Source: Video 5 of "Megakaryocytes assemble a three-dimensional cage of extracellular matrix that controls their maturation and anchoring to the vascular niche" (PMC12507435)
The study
The authors examine how extracellular matrix is organised around megakaryocytes (the large cells that produce platelets) in mouse bone marrow, and test what integrins, laminin α4 and matrix metalloproteinases do in megakaryocyte positioning, maturation and passage into blood vessels.

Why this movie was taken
It is part of a microfluidic adhesion test. Megakaryocytes freshly isolated from bone marrow of mice lacking β1 and β3 integrins in the megakaryocyte lineage (Itgb1-/-/Itgb3-/-) were seeded in a PDMS channel coated with fibrillar fibronectin, left 15-45 min at 37 °C, then perfused. Flow is given as 300 µm/s in the methods and 300 s-1 in the results. Single bright-field view, 20x objective, no fluorescent marker. Pf4Cre control cells are in a separate movie. The methods describe 1 min of real-time monitoring; the frame interval and the moment flow starts in this file are not stated, and no clock is printed. Scale bar 50 µm.

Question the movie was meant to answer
How do megakaryocytes without β1 and β3 integrins behave on fibrillar fibronectin when flow is applied?

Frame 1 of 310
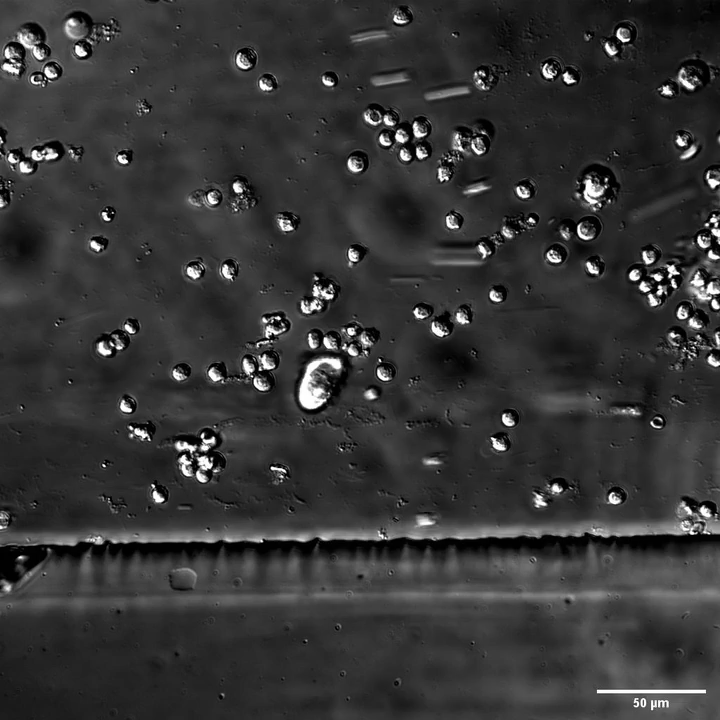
Megakaryocytes normally grip fibronectin through integrins: α5β1 and αIIbβ3 bind its RGD motif and are strengthened by its synergy site, while αvβ3 binds RGD alone [PMC5279944]. Talin and kindlin activate these receptors and, with other adaptors, link them to actin, so bonds cluster and the cell can spread and resist drag. Platelets from mice of this design barely adhere to fibrillar fibronectin at 300 s-1 [PMC12396298]; the experiment asks whether the megakaryocytes keep any hold against flow.

The best megakaryocyte candidate is the large oval cell, roughly 20 by 27 µm, beside a cluster of small cells; a second large, rough-surfaced cell of nearly 20 µm sits farther from the channel wall. The many round cells of about 8-10 µm are probably other marrow cells, though some could be immature megakaryocytes. Many may keep their integrins, but Pf4-Cre also recombines in part of the other blood lineages [PMC3531453], so this is not certain.

Perfusion appears to be already running, because some cells are smeared into streaks roughly parallel to the wall, having travelled during the exposure, while most cells remain sharp. The large oval cell is compact, with no visible spread lamella, as expected of weak attachment. It is still in place, but one frame cannot tell adhesion from resting on the surface or slow rolling. A large cell also meets more drag than its small neighbours.

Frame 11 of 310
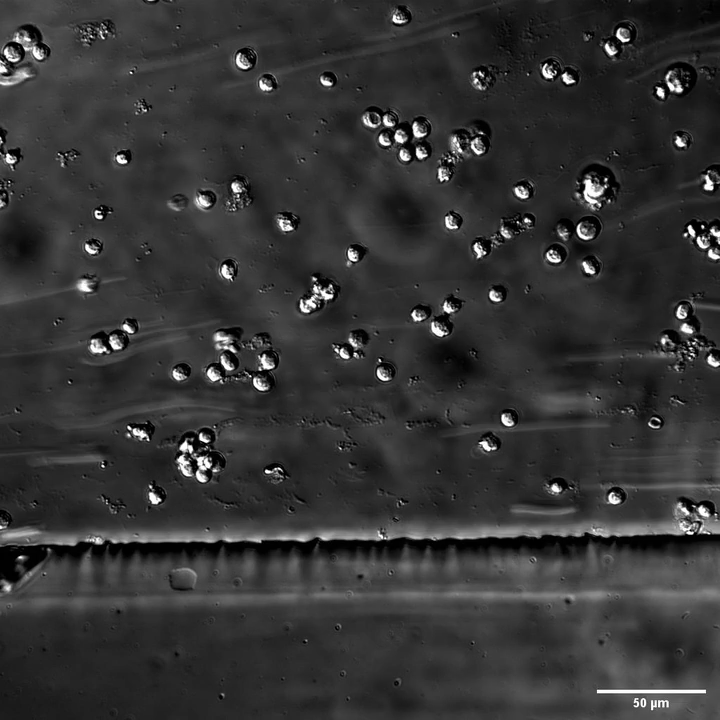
The best megakaryocyte candidate has lost its hold: the large oval cell is gone between one image and the next, leaving no visible membrane remnant or tether. That fits a cell with no β1 or β3 integrin bonds to fibronectin, its remaining contacts probably too few to resist drag. Because each image is held for ten frames, sliding, rolling and abrupt lift-off cannot be told apart.

The load has probably risen too, since passing cells now draw much longer, fainter streaks than in frame 1, suggesting faster flow. A smooth cell of about 13 µm has also gone. A third large cell, about 15 µm, has crept roughly 6 µm downstream without leaving, as a rolling or slipping cell would.

Loss is not confined to large cells. A dense clump of about ten small cells on the upstream side has vanished whole, along with much of the cluster beside the oval cell and several single cells. Many of these may retain integrins, so weak settling or failure of whole clumps matters as well. The rough-surfaced large cell has not visibly moved, so release is not universal; its identity remains uncertain.

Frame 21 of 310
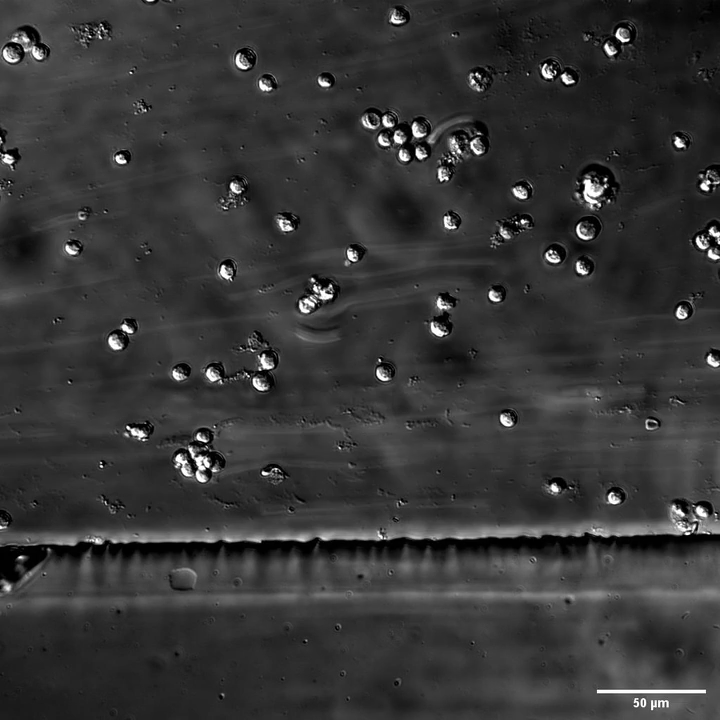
Weakly held cells keep peeling off while a firmer population stays. The third large cell, about 15 µm, which had been creeping downstream, is now gone along with its small neighbour. Creep followed by loss suggests its contacts slipped and then failed under drag, as expected if no β1 or β3 integrin bonds could reinforce them. Its identity is still unconfirmed, and the departure itself falls between frames.

Several small cells have left too, some from multicell groups. Others shift the same way: one appears to move about 9 µm and another about 3 µm, consistent with intermittent rolling or slipping on short-lived bonds. Passing cells curve around standing clusters, so clusters disturb flow locally, and collisions may add to detachment.

The rough-surfaced large cell and a compact group of seven small cells have barely moved. If that large cell is a megakaryocyte, it has some integrin-independent or nonspecific hold; bright field cannot say which. Without the control, the loss cannot be attributed to integrin deletion alone.

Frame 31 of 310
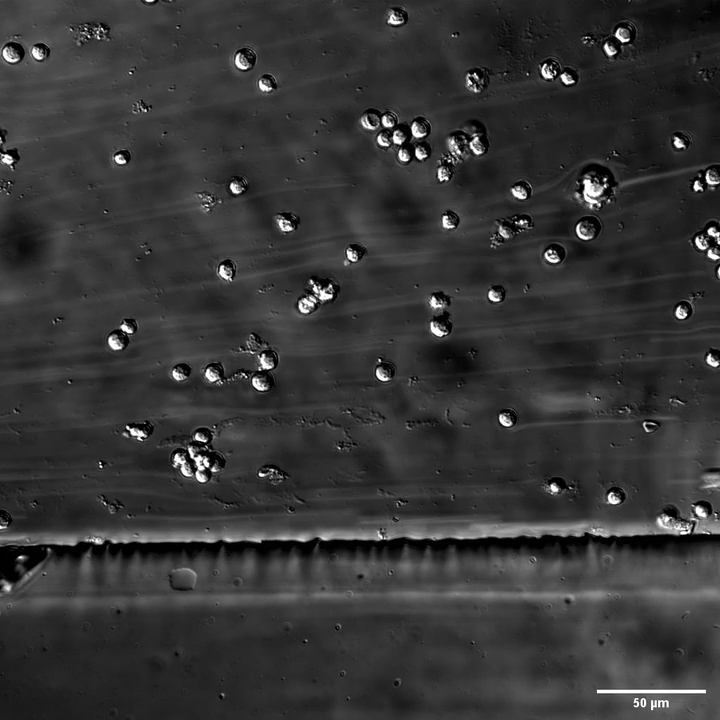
Detachment continues but now takes only a few cells, suggesting that much of the weakly held population has already gone. A roughly 13 µm cell has left from between two smaller neighbours that stayed put. It may have met more drag, or been held mainly by those neighbours rather than by fibronectin. Three isolated cells of about 8-10 µm and one smaller body have also gone, so size alone does not decide who leaves.

Others are yielding without letting go. A cell at the channel wall has swung about 6 µm downstream, while granular material behind it still reaches an anchored spot, as if it were pivoting on a tether. One cell of a stacked pair has slipped 3-4 µm in the same direction. Granular material lying against another resident has slid about 11 µm downstream while that cell stayed, so the flow also strips loosely held, non-cellular matter.

The rough-surfaced large cell stays in place even as passing cells stream by it, and the group of seven holds together. If the large cell is a megakaryocyte, its hold probably depends on something other than β1 or β3 integrins, perhaps nonspecific sticking.

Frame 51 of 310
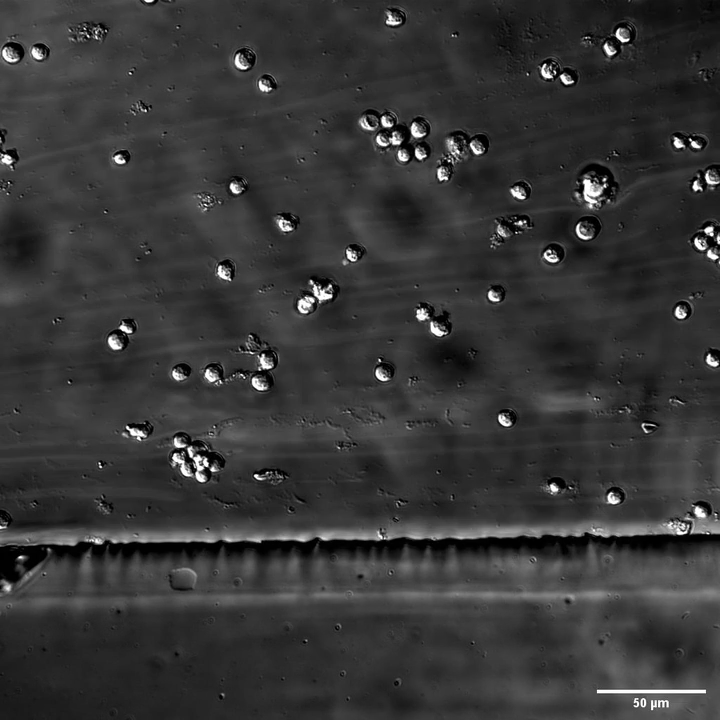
The weak population keeps thinning, and cell-cell contacts now look like an important part of what holds some cells. The upper cell of the stacked pair has swung about 8 µm around its stationary partner to its downstream side, and a cell on the cluster near the wall has shifted about 10 µm downstream along the cluster's edge. Both stay in contact, as if their hold on fibronectin slipped while their hold on neighbours did not.

The wall cell supports the tether idea: it moved further downstream, then vanished, leaving its granular material behind, so the link itself probably failed. Two isolated cells and one member of a small group went earlier in the interval. Loss is not one-way, though: a cell has arrived from the flow and sits sharp against the upstream side of a standing cell, held by sticking or by simple blocking.

The rough-surfaced large cell remains in place. Without labels, none of these movers can be assigned to the integrin-deficient megakaryocytes.

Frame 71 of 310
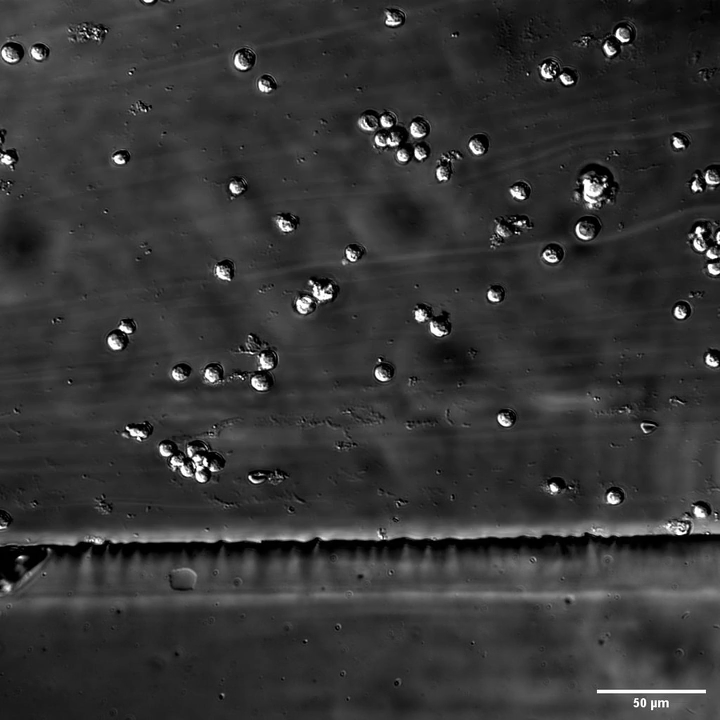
Detachment has slowed to a trickle, and this interval shows cell-cell contact failing as a safeguard as well as succeeding. A textured cell of about 11 µm left its group of three although both neighbours stayed. Granular material remains there, perhaps membrane or matrix torn from the cell, or older debris. One cell of an isolated pair also left; a briefly smeared cell about 25 µm downstream may be that partner, moving slowly close to the surface.

By contrast, a cell on the cluster near the wall slipped about 8 µm downstream around its edge but stayed attached, and the elongated body beside that cluster slid forward, leaving granules behind it. The group at the upstream edge shifted slightly as another cell came into view.

The rough-surfaced large cell still resists flow, and a passing cell's curved track suggests it deflects traffic. Its persistence argues for firm anchorage, but megakaryocyte identity remains unproven.

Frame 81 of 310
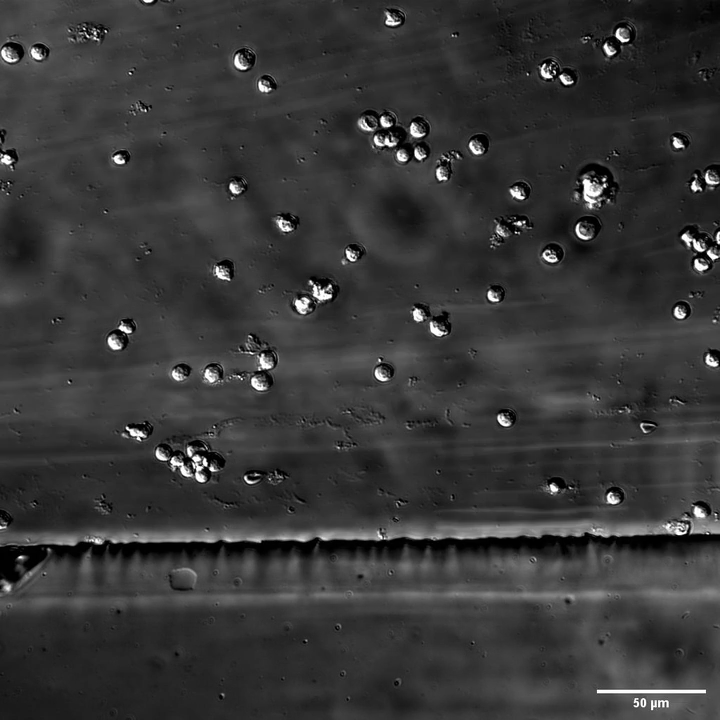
The remaining cells have entered a phase of slow slipping rather than release: no resident cell clearly leaves in this interval, although fast streaks show that perfusion continues. Drag is now acting mostly on the cells that earlier losses left behind, which probably have stronger or more numerous contacts.

The clearest yielding is in the aggregate at the upstream edge, where the leading and lower cells move about 4-6 µm downstream and rearrange without separating. Their contacts with one another probably outlast their hold on the substrate, though some of the change could be rolling within the aggregate. The outermost cell of the cluster near the wall creeps another 2-3 µm, and the elongated body beside it slides 1-2 µm farther from its granules. Cells inside the group of seven also shift slightly.

The rough-surfaced large cell and its smooth, 12 µm neighbour stay fixed and show no visible spreading. Persistence here therefore does not require obvious spreading, but it cannot reveal the receptor or the cells' genotype.

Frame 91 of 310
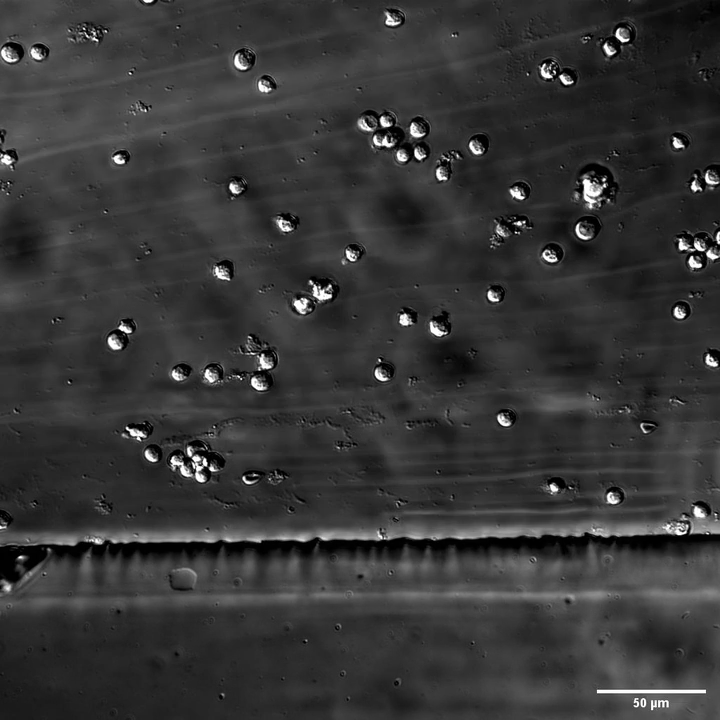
Slow slipping continues without any clear loss of a resident cell, but now neighbours are coming apart. The outermost cell of the cluster near the wall, which had crept along its edge for many frames, has moved about 5 µm downstream and now stands clear of it. An 8 µm cell likewise slid about 6 µm from its stationary partner, opening a gap.

Neither was swept off, although passing cells still draw long streaks. Both therefore keep some hold on the surface, probably through short-lived bonds or friction that let them roll or slip. This qualifies the earlier idea that cell-cell contact outlasts substrate contact: here it failed first.

The aggregate at the upstream edge still yields as a unit, its leading and lower cells moving another 3-4 µm while staying together. The rough-surfaced large cell and its smooth neighbour remain fixed. The movers are small and unlabelled, so their slipping cannot be assigned to integrin-deficient megakaryocytes.

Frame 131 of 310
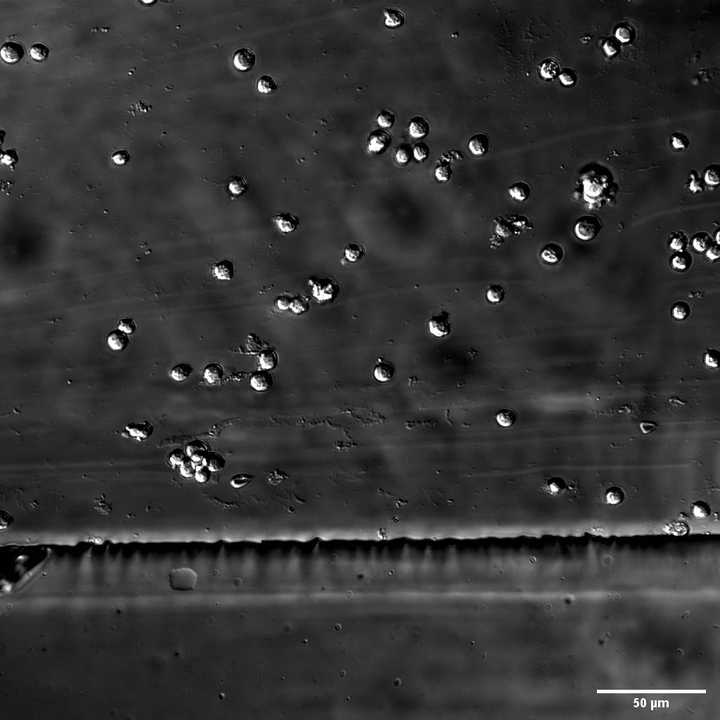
Slow slipping has turned into outright release for some cells, so creep now looks like a stage before loss rather than a stable hold. Both cells that had just come away from their neighbours are gone. The one from the cluster near the wall went first. The small cell that had parted from its stationary partner slid about 6 µm farther, smeared by its motion, before it too vanished. Their neighbours therefore probably supplied much of their hold; alone, their contacts presumably broke faster than new ones formed.

The group of seven is no longer firm: its leading cell swung outward, lost sharpness as if lifting from the surface, and left. Two others shifted until they overlapped. The body beside a large textured cell lengthened and resolved into two. Stacked cells sliding apart are likelier than division, given the passive flow-directed shift. At the upstream edge, the aggregate's lower cell moved about 7 µm downstream but stayed with its neighbours.

The rough-surfaced large cell and its smooth neighbour stay in place. Retention therefore still varies widely among unlabelled cells.

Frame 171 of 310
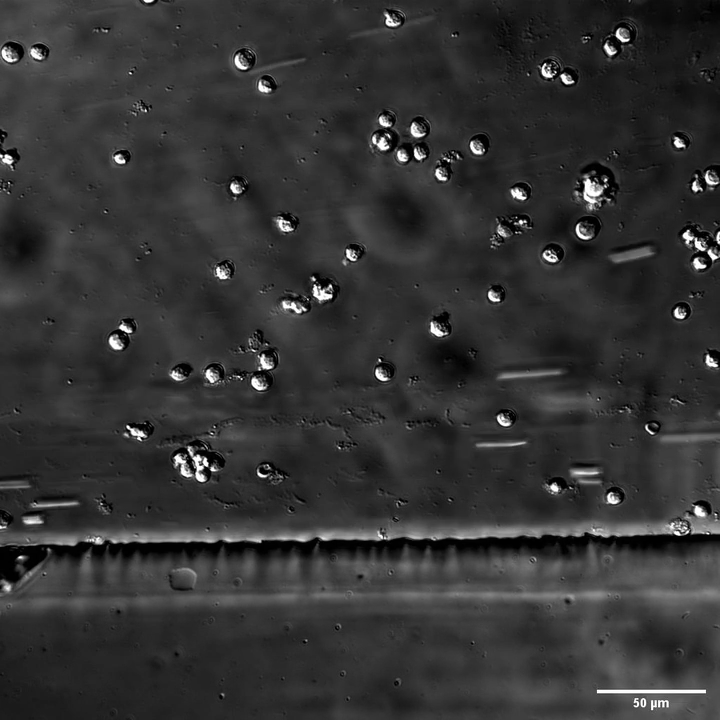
Drag on the attached cells has fallen, and they recoil upstream, so part of their earlier displacement was stretch held under load rather than permanent slip. Passing cells now trace short, distinct streaks, many about 13-30 µm, instead of long, faint ones. No resident cell is clearly lost.

The recoil is nearly universal. Singly attached cells that the flow had pushed downstream ease back by up to about 0.7 µm, while the channel wall and flat marks on the surface do not shift. The least anchored move most: the elongated body beside the cluster near the wall returns about 11 µm to its granules and rounds up, two cells of the upstream-edge aggregate return about 6-10 µm, and a pointed cell closer to the wall also rounds. Stretched cell bodies or thin membrane tethers may be pulling back. Granular patches on the surface ease back as well, so flexible fibronectin fibres could be part of the spring. A brief flow reversal is possible, since streaks do not show direction.

The two bodies beside the large textured cell overlap again, further weakening division. The rough-surfaced large cell stays attached but regains about 0.3 µm of the 0.6 µm it had yielded, so its anchorage is stiff rather than rigid. Retention at this lower drag says less about adhesion strength, and none of the recoiling cells can be assigned a genotype.

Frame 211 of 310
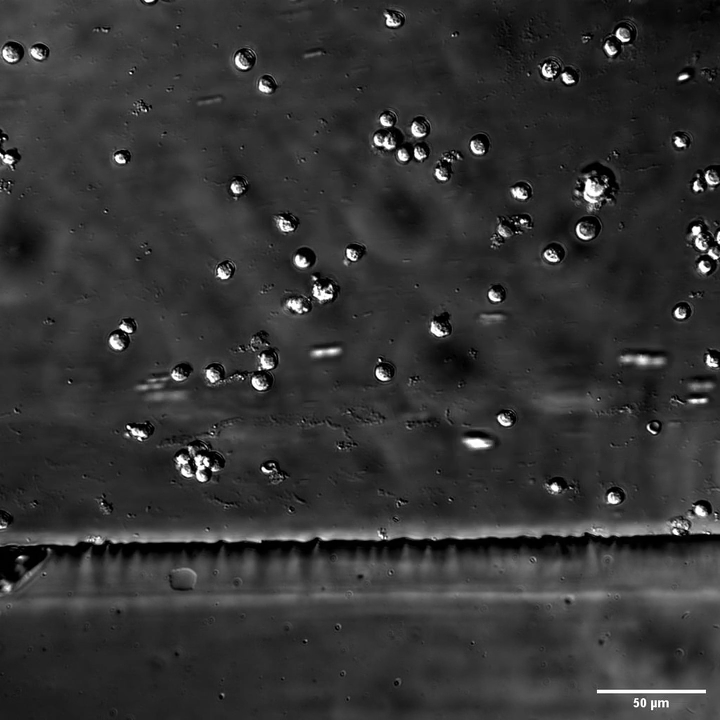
Flow has weakened further, so the surface now keeps cells rather than shedding them. Most passing cells leave marks of only about 10-20 µm, including the cell body, and no resident cell is clearly lost. A round cell of about 11 µm has come in from the stream beside the large textured cell and almost stopped, creeping only about 2 µm downstream. Slower flow gives cells time to settle and form bonds, but it may simply be resting or rolling.

Deformed contacts keep relaxing. Cells of the upstream-edge aggregate, the tethered body by the wall cluster and that cluster's leading cell return another 2-3 µm upstream, while two overlapped cells in the former group of seven resolve side by side. The newcomer's downstream creep argues against sustained flow reversal, favouring elastic recoil.

The rough-surfaced large cell and its smooth neighbour remain fixed. At this drag, retention cannot reveal integrin-dependent strength, and the newcomer's identity is unknown.

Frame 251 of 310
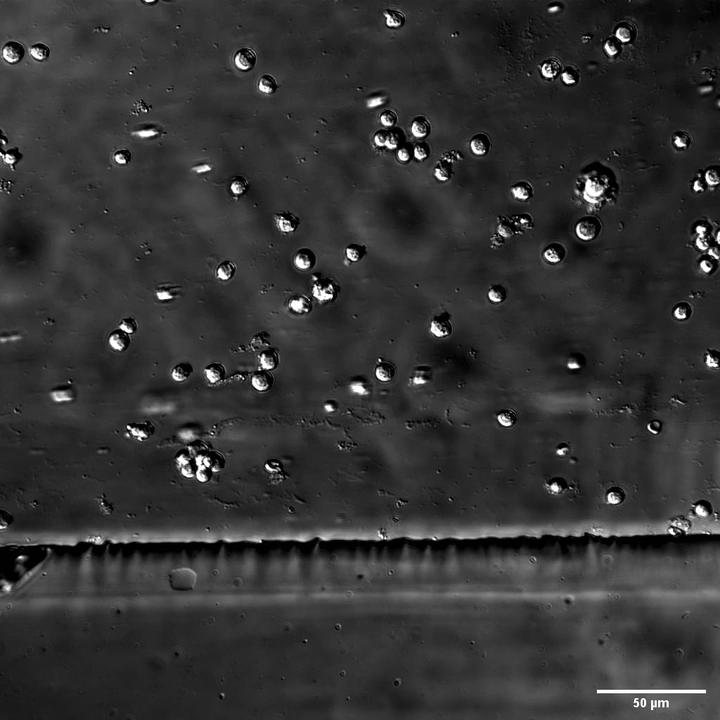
Flow keeps weakening, so the attached cells carry less load and their contacts go on relaxing. Passing cells now blur only slightly, many to little more than their own length, and no resident cell is lost. These cells still drift downstream, while attached ones ease upstream by about 1-3 µm: one cell of the upstream-edge aggregate, the tethered body by the wall cluster, and a cell of the former group of seven. Opposite movement in the same stream strengthens the case for elastic recoil of stretched membrane or cortex over sustained flow reversal.

The roughly 11 µm newcomer has stopped creeping and holds its place, so it has probably lodged, though it may only be resting under low drag. Most other drifting cells pass without being captured, so slow flow alone does not ensure attachment.

The rough-surfaced large cell and its smooth neighbour stay fixed, without visible spreading. Persistence now is a weak test of adhesion; the earlier losses under stronger flow remain more informative, but still unassigned to genotype.

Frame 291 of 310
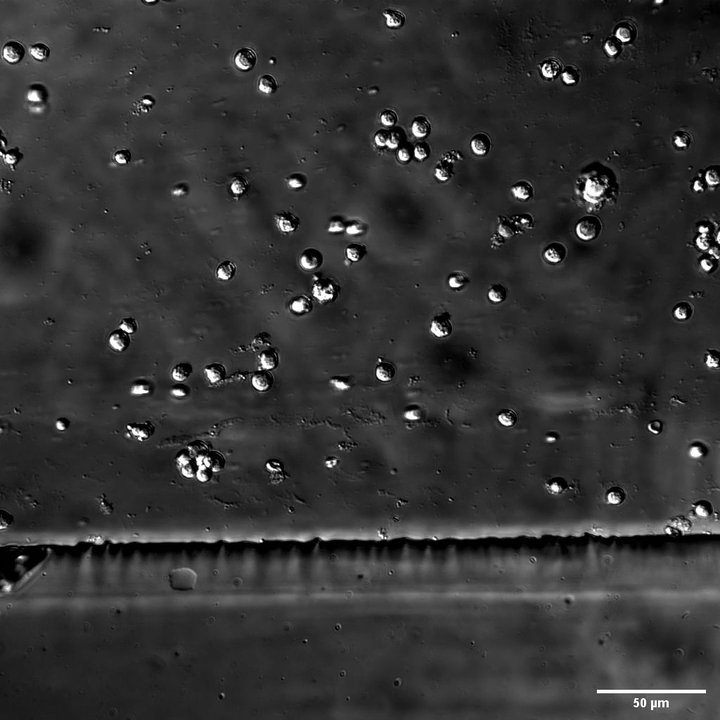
The stream now barely loads the attached cells: passing cells look almost round, blurring by less than their own length, and no resident is clearly lost. They still travel downstream from one image to the next, so perfusion has slowed rather than stopped.

The roughly 11 µm newcomer has eased about 2 µm upstream, against the traffic, gradually but with its largest step late in the interval. A merely resting cell should not do that, so it probably has a contact that stretched under drag and is recoiling, though local flow disturbance is possible. This strengthens the reading that it lodged. A cell of the upstream-edge aggregate relaxes by another 1-2 µm.

Capture remains rare. What appears to be a joined pair passed between the rough-surfaced large cell and its smooth neighbour and kept going, so proximity at low flow is not sufficient for sticking. Both residents stay in place; none of these cells can be assigned a genotype.

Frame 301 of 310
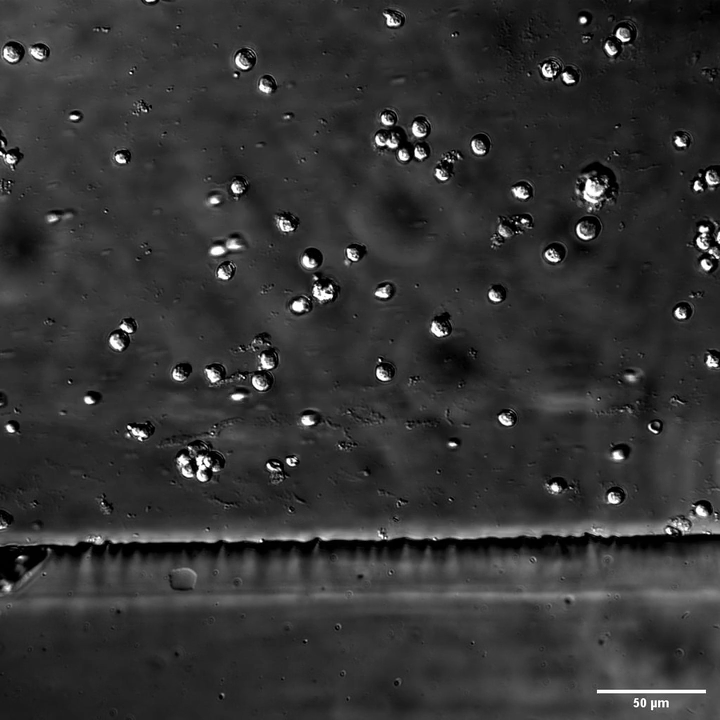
The system has settled into a steady split between cells that hold and cells that drift, and no established resident clearly leaves. The stream still runs downstream, but near-surface cells lag: between this image and the last, the small cell approaching a resident near the wall covers only about 18 µm, while others travel about 33-46 µm. The joined pair goes about 55 µm and changes its tilt as it travels, consistent with tumbling in shear. This spread probably reflects faster flow higher above the wall, plus rolling or brief contacts in the slowest cells. The time between images is not stated, so these are relative displacements, not speeds.

The roughly 11 µm newcomer now moves less than 1 µm, which brings it back to about where it first appeared: its recoil is nearly complete and it appears lodged. The upstream-edge aggregate, rough-surfaced large cell and smooth neighbour also hold. With this little load, their persistence says little about β1 or β3 integrins, and the cells' genotypes remain unknown.

